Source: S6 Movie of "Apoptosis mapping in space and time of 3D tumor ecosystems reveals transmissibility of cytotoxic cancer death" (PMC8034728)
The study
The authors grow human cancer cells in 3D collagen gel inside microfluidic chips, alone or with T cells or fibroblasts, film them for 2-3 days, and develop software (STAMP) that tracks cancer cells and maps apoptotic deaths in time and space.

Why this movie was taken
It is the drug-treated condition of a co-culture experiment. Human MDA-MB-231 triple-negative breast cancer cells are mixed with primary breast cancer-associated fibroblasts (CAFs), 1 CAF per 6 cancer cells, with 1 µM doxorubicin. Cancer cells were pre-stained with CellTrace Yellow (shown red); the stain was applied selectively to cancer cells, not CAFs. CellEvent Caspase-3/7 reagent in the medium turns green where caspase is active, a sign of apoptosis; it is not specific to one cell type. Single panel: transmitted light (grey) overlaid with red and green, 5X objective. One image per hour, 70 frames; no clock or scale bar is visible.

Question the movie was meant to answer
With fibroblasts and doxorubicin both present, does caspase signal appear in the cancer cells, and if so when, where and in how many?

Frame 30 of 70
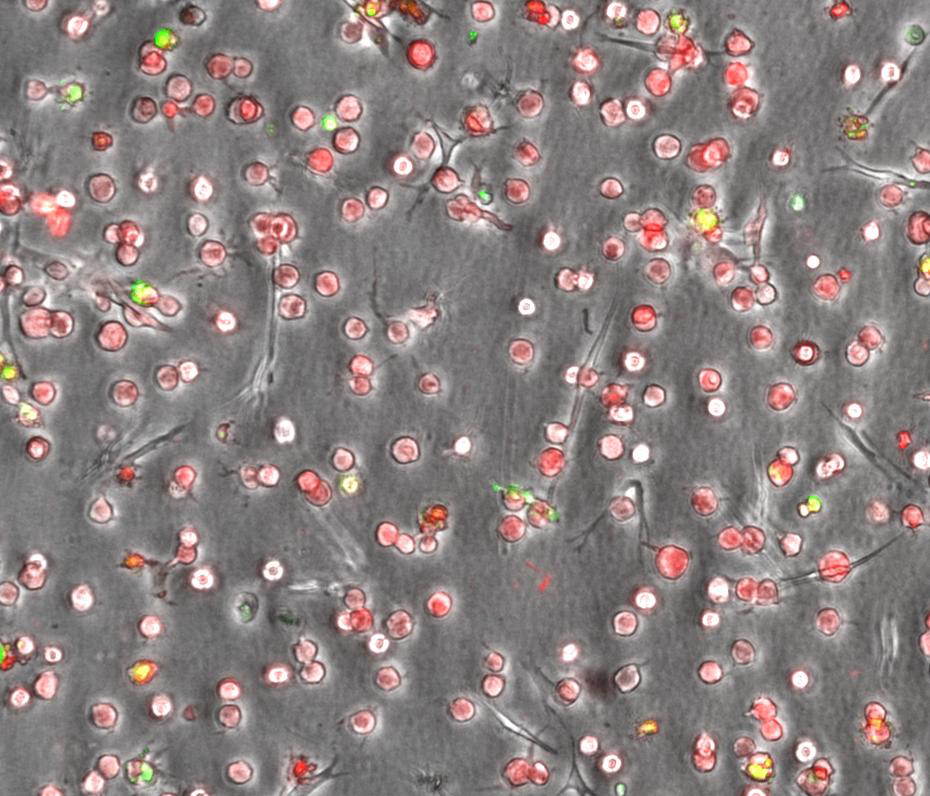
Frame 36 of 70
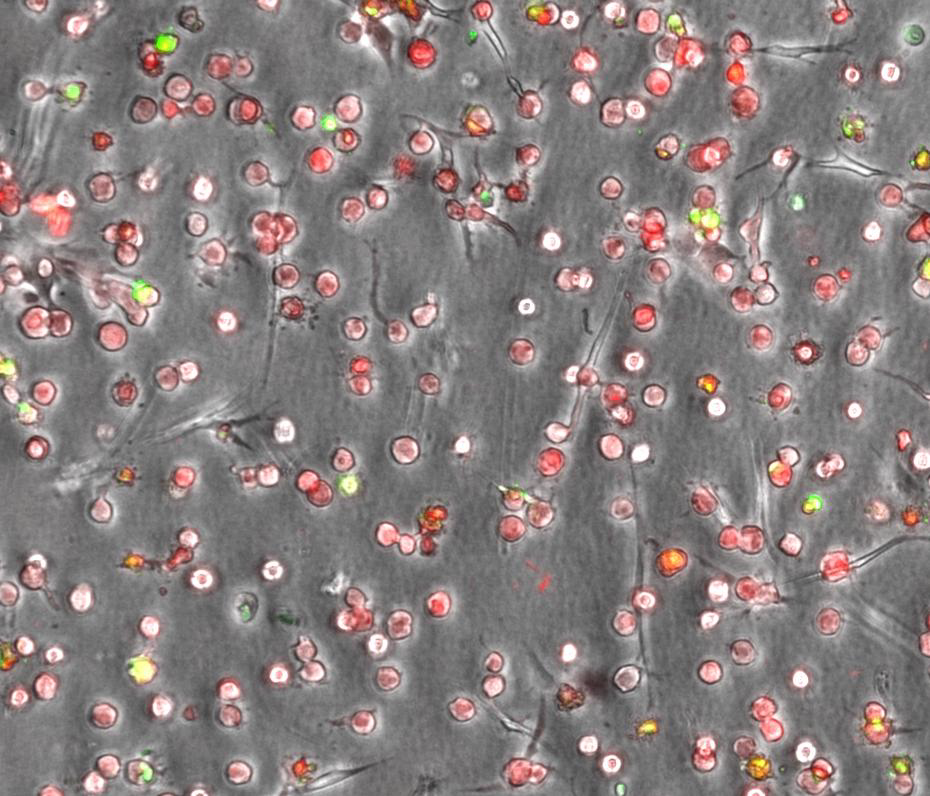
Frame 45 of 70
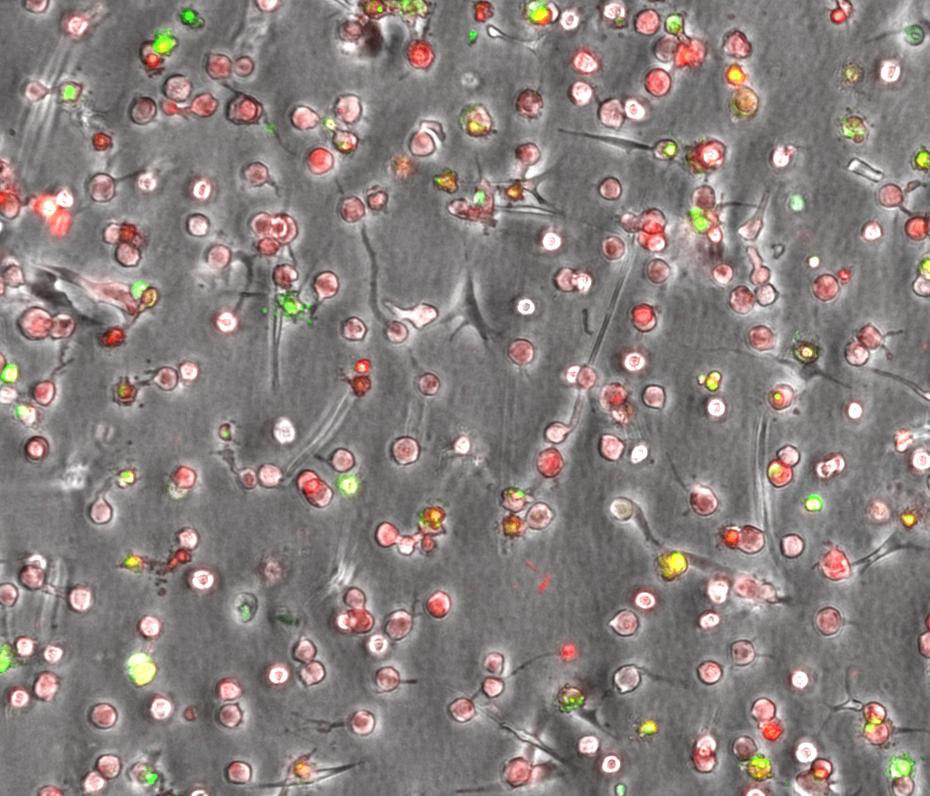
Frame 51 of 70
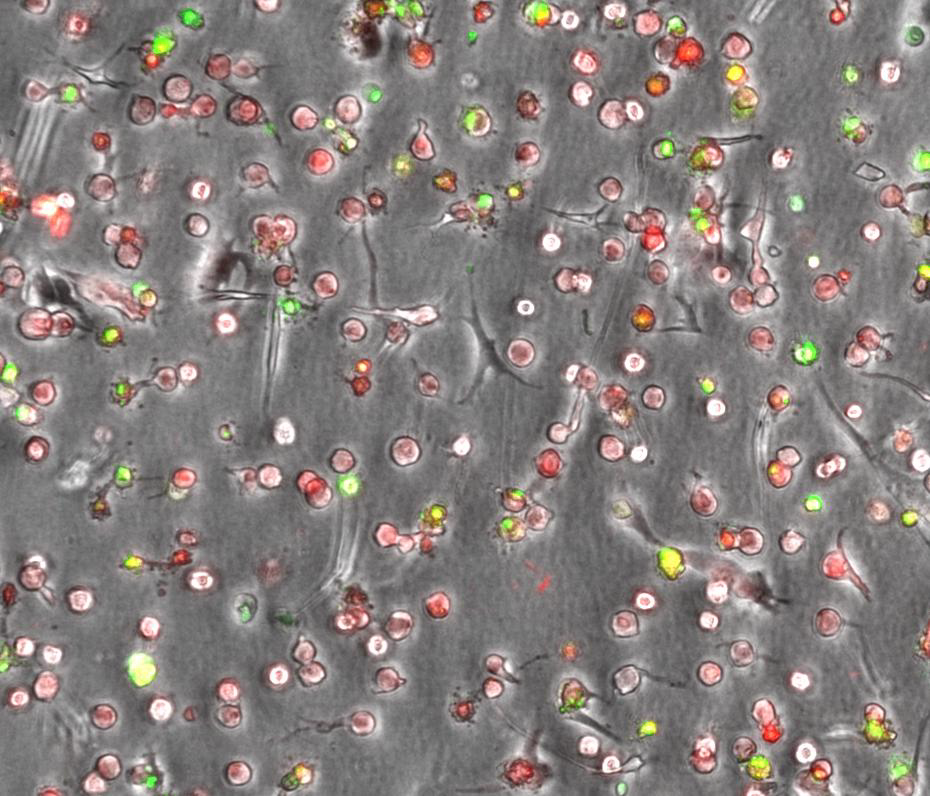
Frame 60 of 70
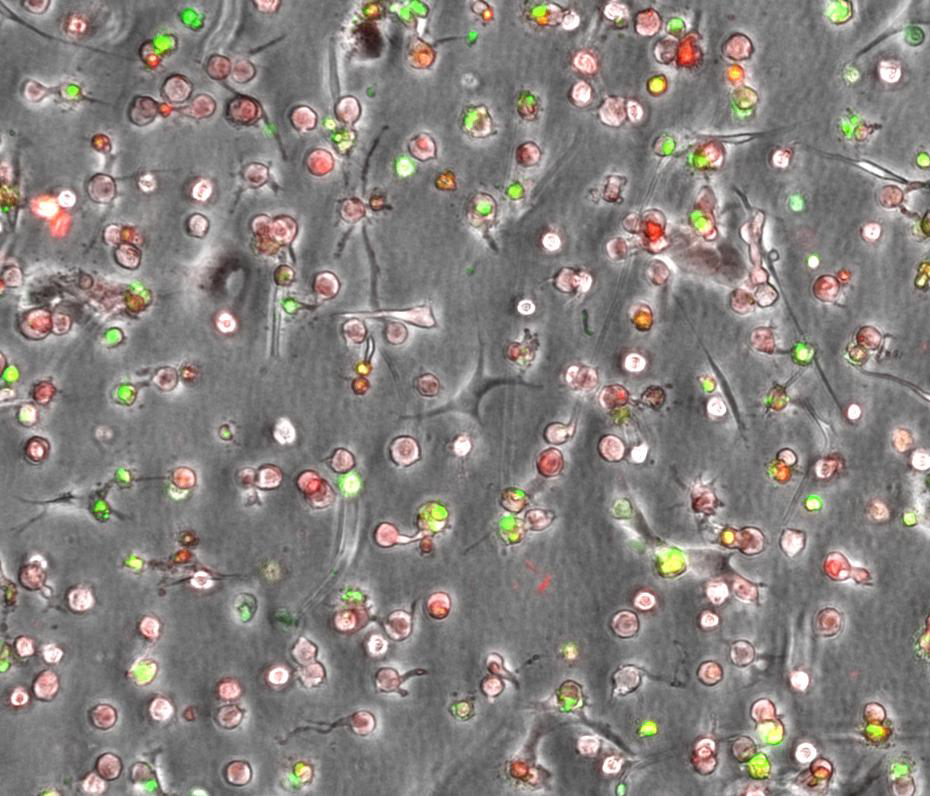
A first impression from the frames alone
Blebbed cancer cell re-rounds, then a caspase-positive particle appears at its rim and later near its middle. Seen: this cell is surrounded by fragments at frame 34, looks darker and smaller at frame 36, is round again at 38-42 with a small caspase-positive dot at its edge, and has a compact spot near its middle at 44-48, before breaking up at about 52-56. At frame 40 the dying cell nearby has positive fragments scattered around it. Inference: the edge-to-centre order could mean uptake of an apoptotic fragment from that neighbour, followed by the host's death. It could equally be its own slow, partly reversed apoptosis. Tumour cells engulfing neighbours is known from other work; it has not been shown here.

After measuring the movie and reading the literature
Slowly dying cancer cell with a moving speck
In one drug-treated cancer cell, which had already shed fragments and shrunk, a caspase-reporter speck on the edge vanished in the same hour that a brighter speck appeared over the middle, about ten hours before the cell itself lit up; the cell's own slow death explains this at least as well as swallowing a neighbour's fragment, which was not shown.

Whether this cell swallowed part of its neighbour cannot be tested here: that needs two labels, depth and faster imaging. The evidence is one cell, the only clean case among 50 cells with an edge speck in four movies.

The sequence is mostly real. A large, round, red-labelled breast cancer cell, about 50 pixels from a dying one, is smooth at frame 33 and ringed by fragments at frame 34. A green speck sits on its upper-left edge from frame 38 to 43. At frame 44 it is gone and a compact spot lies over the middle, 11 pixels (about 7 micrometres) away: the edge falls from 50 to 8 grey levels while the middle rises from 12 to 110. The cell's own green rises sharply at frames 54-55 as it breaks up.

One part does not hold. The diameter drops from 27 to 24 pixels by frame 37 and never returns. This is one-way shrinkage, not reversed apoptosis.

The same-hour swap favours a single particle changing place. Independent events would coincide about 0.01 times in this movie, but that estimate is post hoc and too low if both events cluster on dying cells. Nor need the particle be inside: this is one focal plane, and green later lies toward the opposite edge. The 2.9-fold brightness jump leaves room for a separate signal arising in place.

On origin, the evidence is split. For the cell's own debris: it shed fragments first, and these were faintly green when the neighbour had almost none; a dark bleb stood near the speck's site at frame 35. In the untreated monoculture, three cells shed bodies that turned green while the main body stayed largely red. Against it: the bleb had faded by frame 37, and monoculture bodies turned green within about 1-2 hours, whereas this speck came four hours after shedding. For the neighbour: the speck appears in the hour its fragments turn green, and particles lie in the gap at frames 40-42. Against: these are seen only after the speck was on the edge.

There was no clean repeat in three other movies. The paper plots only population rates and a death-induction index, and proposes soluble signals. Engulfment of whole cells by doxorubicin-treated breast cancer cells is already published with two labels.

Verdict: a real sequence in one cell, most likely (about 55%) its own drawn-out apoptosis. Engulfment of a neighbour's fragment is possible (about 10%), and a causal link to death less so (5%).

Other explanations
(1) Two unrelated events, the rim fragment lost or defocused while a caspase-positive condensed inclusion arises in place: ~22%.
For: 2.9x brightness jump; a phase ring already in the cell at f35-36; slight central signal at f43 (12 v about 2-4 at f39-42); compact first green in 29 of 98 ever-green S6 tracks, automated and uncurated.
Against: same-hour swap; most compact onsets viewed brighten gradually.

(2) Neighbour's fragment engulfed, the first reader's idea: ~10%.
For: timing at f38; 2 h burst-to-green delay fits the neighbour better; green particles in the gap at f40-42 (984, 712, 448); edge-to-middle order.
Against: no particle tracked across the gap; gap signal is 0 at f38 and 52 at f39, after the dot is on the rim; host injured first; no depth.

(3) Neighbour's fragment stuck to or sliding over the host, not engulfed: ~8%.
For: as (2), plus green toward the opposite edge at f51 and f53. Against: as (2).

(4) Partly reversed apoptosis: ~3%. Size never recovers.

(5) CAF transport: ~2%. A CAF process lies by the neighbour at f40-48, not seen touching the dot.

(6) Compression or stage shift as the whole cause: excluded.

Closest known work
NEAREST OPENED: PMC9632905 (keyword passages). Live imaging of doxorubicin-treated senescent MCF-7 cells engulfing whole untreated neighbours. Same: drug-treated breast cancer cells as possible hosts. Differs: two labels, confocal, whole cells, days 3-8, not a caspase-positive fragment in collagen. Left as new: only the possible fragment-then-host-death order in one cell, which is not established here.
Abstracts only: PMC10669708, senescent wild-type p53 cells engulf neighbours in vacuoles, with survival benefit. PMC4609350, PMC7648987, PMC6695441, non-professional and homotypic phagocytosis, so uptake of dead material by non-macrophages is established. PMC5624876, PMC5505699, entosis of whole live cells. PMC6170572, PMC5655817, anastasis; no recovery is seen here.
My eight searches found no paper on uptake of a caspase-reporter-positive fragment followed by the host cancer cell's death.

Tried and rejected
- Smooth particle track: none; position jumps between f43 and f44.
- Signal conservation as an identity test: failed (2.9x); clipping, focus and chroma blocks make it weak either way.
- Host recovery: rejected by size.
- Continuous bleb from f35 to the f38 dot: not supported at f37.
- Red content of the spot to name its origin: uninformative, since both cells carry the same dye and the spot overlies red cytoplasm.
- Montage of 44 of the compact-onset candidates (18 in S6, 10 in S2, 10 in S5, 6 in S1): no clean second case. The rest were covered only by the automated search. S2 track 156 is a counter-example: its rim dot stays outside f57-64.
- S6 track 126 and S5 track 76 look cell-in-cell-like but have no preceding rim dot.
- Searches on breast-cancer engulfment, bystander uptake and tumour efferocytosis gave nothing closer.

